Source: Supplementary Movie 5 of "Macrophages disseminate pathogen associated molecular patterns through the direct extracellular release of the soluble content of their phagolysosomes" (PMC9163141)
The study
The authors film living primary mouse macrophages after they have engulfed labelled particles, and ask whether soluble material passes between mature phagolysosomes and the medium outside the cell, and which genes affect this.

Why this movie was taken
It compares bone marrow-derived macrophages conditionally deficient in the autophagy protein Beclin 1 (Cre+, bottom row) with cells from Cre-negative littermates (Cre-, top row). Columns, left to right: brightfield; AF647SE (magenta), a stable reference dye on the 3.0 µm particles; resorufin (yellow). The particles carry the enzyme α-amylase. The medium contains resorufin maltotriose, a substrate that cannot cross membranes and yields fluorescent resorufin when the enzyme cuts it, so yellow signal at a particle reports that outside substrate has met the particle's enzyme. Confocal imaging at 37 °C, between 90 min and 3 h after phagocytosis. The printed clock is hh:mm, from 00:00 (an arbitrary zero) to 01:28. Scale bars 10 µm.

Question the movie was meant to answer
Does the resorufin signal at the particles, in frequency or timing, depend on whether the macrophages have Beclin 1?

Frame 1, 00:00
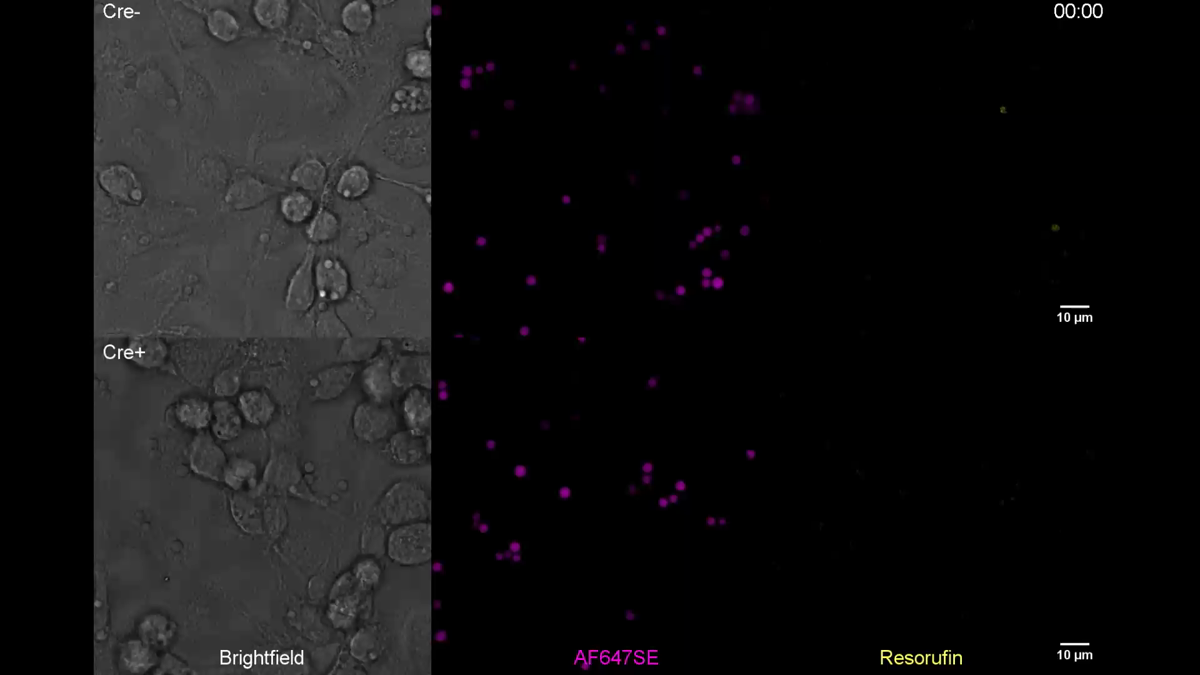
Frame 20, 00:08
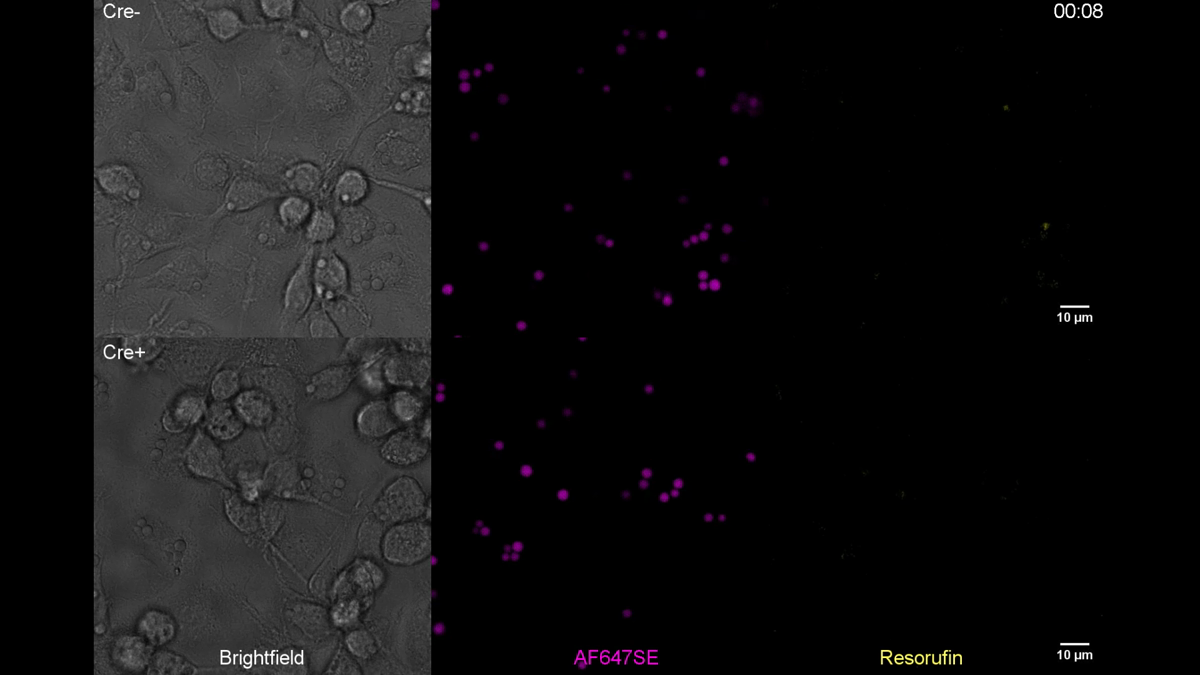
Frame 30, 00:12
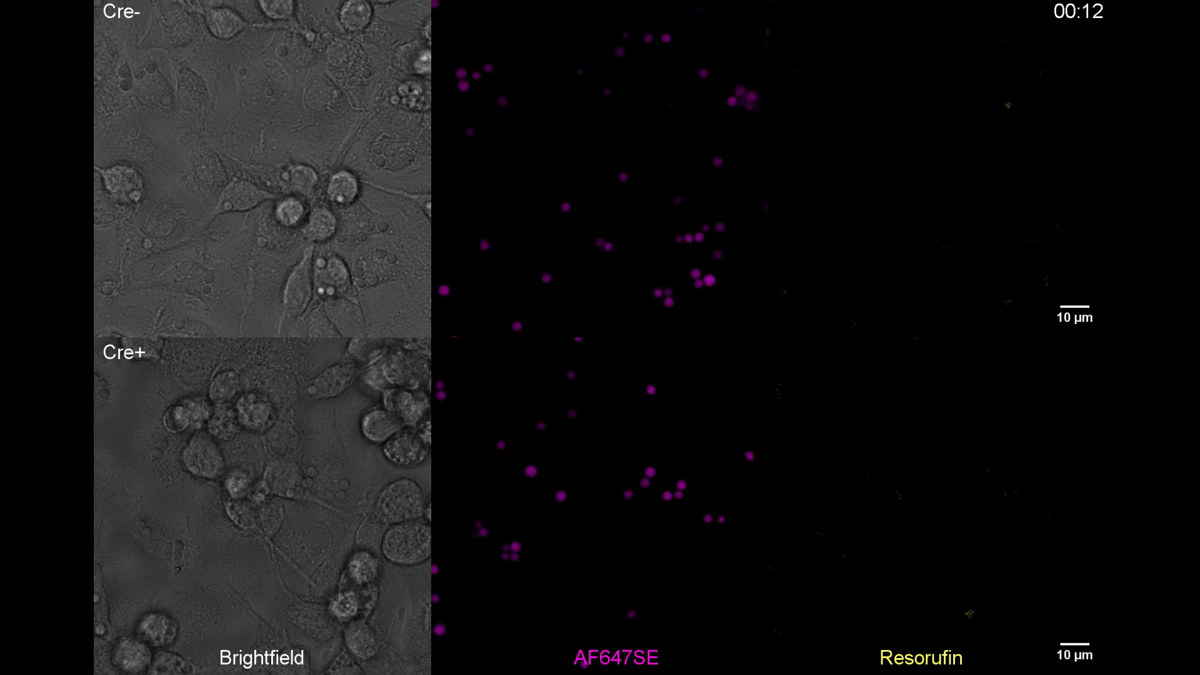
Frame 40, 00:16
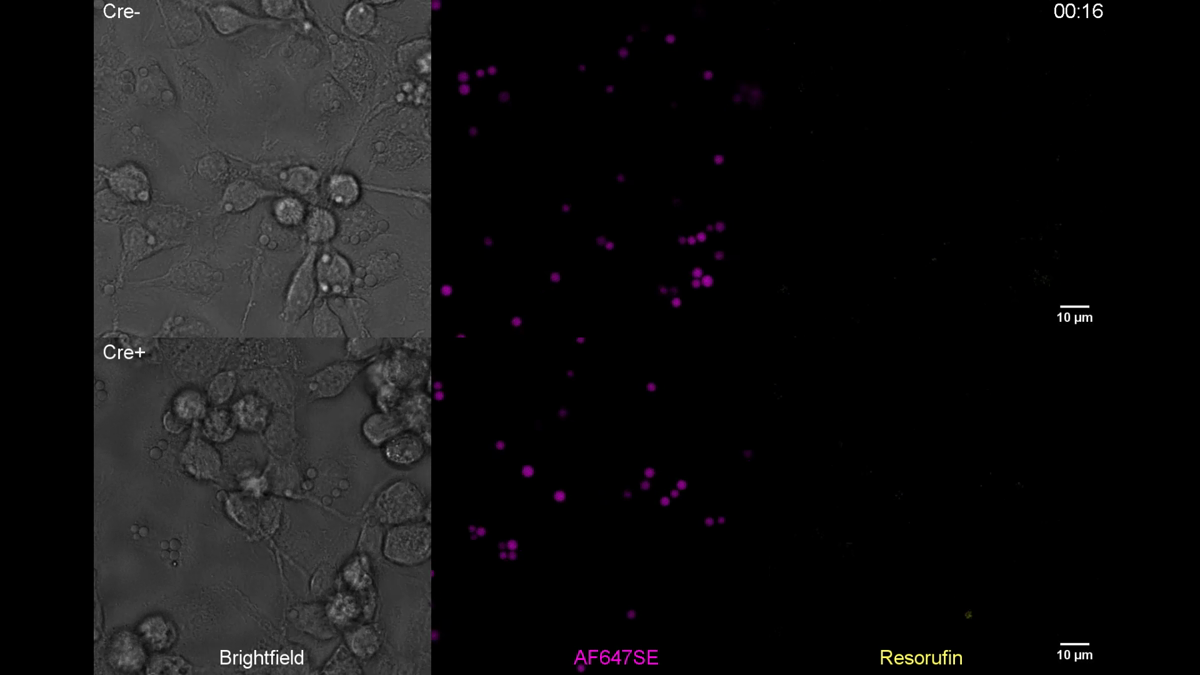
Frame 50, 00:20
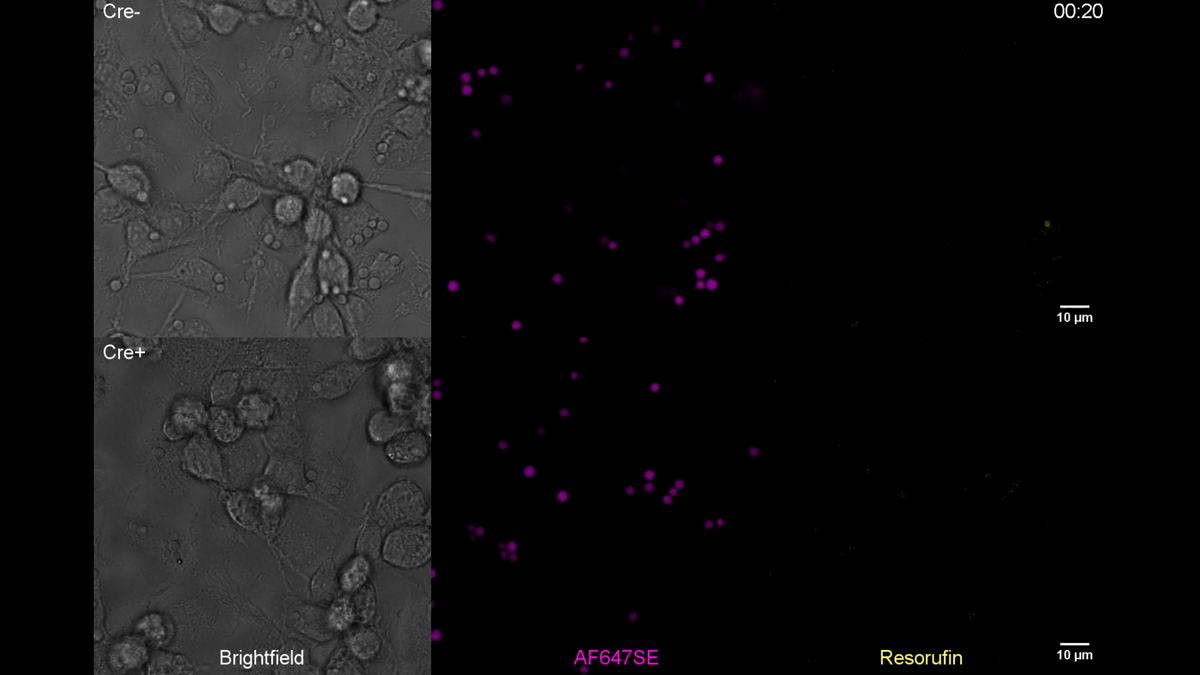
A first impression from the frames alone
One compartment switches its resorufin on and off repeatedly while its row neighbours stay dark. Seen: resorufin is present at 00:00-00:08, 00:20-00:28, 00:44-01:00 and 01:28, with dark intervals in which the particle can still be followed by its weak AF647SE. The brighter-labelled neighbours a few micrometres away stay dark. The last phase is the brightest, so the enzyme is not used up. Established: the substrate cannot cross membrane, free resorufin can leak away, and it dims in acid. Inference: this compartment may be in a state that permits repeated, reversible exchange with the outside (transient fusion, a pore that opens and reseals, or repeated vesicle delivery), or its pH may oscillate and mask and unmask product. In either case the property belongs to the compartment, not to the whole cell.

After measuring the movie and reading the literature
One particle compartment lights up four times
One particle compartment in a normal macrophage turned its 'outside substrate got in' signal on in four separate phases in 88 minutes while two neighbouring particles stayed dark, which is the repeated release behaviour the authors themselves describe and plot.

Macrophages digest what they swallow in sealed, acidic phagolysosomes. The source paper proposes that some briefly open to the medium, a process it calls eructophagy. The first reader saw one particle compartment do this several times while its neighbours did not. What this movie cannot test comes first: it has no pH dye, second tracer or z-stack, so the cause of each flash is inferred.

The observation holds for that one particle. The movie contains 23 time points 4 min apart. With the panels aligned, resorufin is on in four phases, at 0-8, 20-28, 44-60 and 88 min (12 of 23 points), with values 26-147; at the other 11 points it is 0-3.3, within background. The last phase is the brightest. Two of two measured neighbours stay below 7. The reference label does not differ significantly between on and off points after trend correction (p = 0.23), but its rank correlation with resorufin is weakly positive (rho 0.42, p = 0.047), so a small focus contribution remains possible.

It recurs in 2 of 3 other resorufin movies, one particle each: four phases in Movie 6 and two in Movie 4, but one flash in the short Movie 10. A second particle in the same field also blinks. In the Beclin 1-deficient field 0 of 25 tracks repeat.

Repeated, reversible opening of one phagolysosome is the best explanation. The paper's dextran, GFP and pH experiments on other particles support it. pH oscillation and vesicle delivery are less likely but not excluded. A lasting 'permissive state' is not established: an imperfect census gave excess variance (P = 0.0001) but no excess of repeaters (P = 0.96). That the dark neighbours share the cell was judged by eye.

The finding is not new. The paper says certain phagolysosomes undergo multiple cycles; Supplementary Fig. 3b plots three resorufin flashes in one phagolysosome, and Supplementary Fig. 2 shows repeated release in two of three. Re-opening phagosomes have since been reported in neutrophils, sooner after uptake.

One side note: this particle lost about three quarters of its AF647SE while a neighbour did not, and strong resorufin goes with weak label. Against this, the published multi-flash trace is flat, and flashing tracks as a group keep their label (0.92 vs 1.04). It is a caution about the assay, resting on one well-tracked particle. Comparing flashes on particles with and without AF647SE would test it.

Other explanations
1. pH oscillation unmasking a constant product pool: about 10% as sole cause. Resorufin dims in acid (established) and the paper shows neutralisation accompanies events. The last peak is four times the first (147 vs 36), which would need new product, a larger pH change or less quenching; this weakens but does not exclude it. Not testable here.
2. Repeated delivery of substrate by endocytic vesicles: about 6%. The authors argue against it because flashes appear within minutes of adding substrate; a reviewer raised it. Not testable here.
3. Movement through focus as sole cause: about 3%. Against: no significant ON/OFF difference in trend-corrected AF647SE (p = 0.23), steady neighbours, full yellow disk at 88 min when AF647SE is lowest. For: rho 0.42, p = 0.047.
4. Permanent rupture, cell death or an extracellular particle: about 1%. Signal returned to background after three of three completed phases.
5. Brightness set by label: AF647SE may quench resorufin by energy transfer, or AF-poor particles may carry more active enzyme. This bears on peak height and detection, not on switching. Peak height falls with AF647SE over 64 Cre- peaks (rho -0.57), 52 non-target peaks (-0.60) and the target's 12 ON points (-0.58, p = 0.048); peaks are repeated measures. Against: over all 23 target points the relation is +0.35 (p = 0.10), and the target's time order explains its 12 points as well (rho 0.59).

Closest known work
PMC9163141 (source, opened): nearest; the same phenomenon, including repeated resorufin flashes in one phagolysosome. Differs in enzyme (cellulase in Suppl. Fig. 3b) and time base. Nothing new is left in the main observation; only the AF647SE side note is unreported there. PMC12444860 (opened): about 12% of neutrophil phagosomes pulse repeatedly, read as re-opening and re-closing, also with inert beads; other cell type and soon after uptake; discusses eructophagy as distinct. PMC439782 (opened): transient partial content release from single fibroblast lysosomes; no particle, and no repeat series in the passages read.

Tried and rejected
First crops used a wrong panel offset; redone with the fitted 338 px. A first Movie 6 script ran out of memory. Repeated frames and display noise (background disks) rejected as causes; focus drift rejected only as sole cause. The census contains one false track (scale bar, 'on' at every point) and over-splits episodes; not used as proof. Searches on eructophagy, lysosome kiss-and-run, phagosome leakage, phagosome heterogeneity and label loss gave no closer paper than those named.

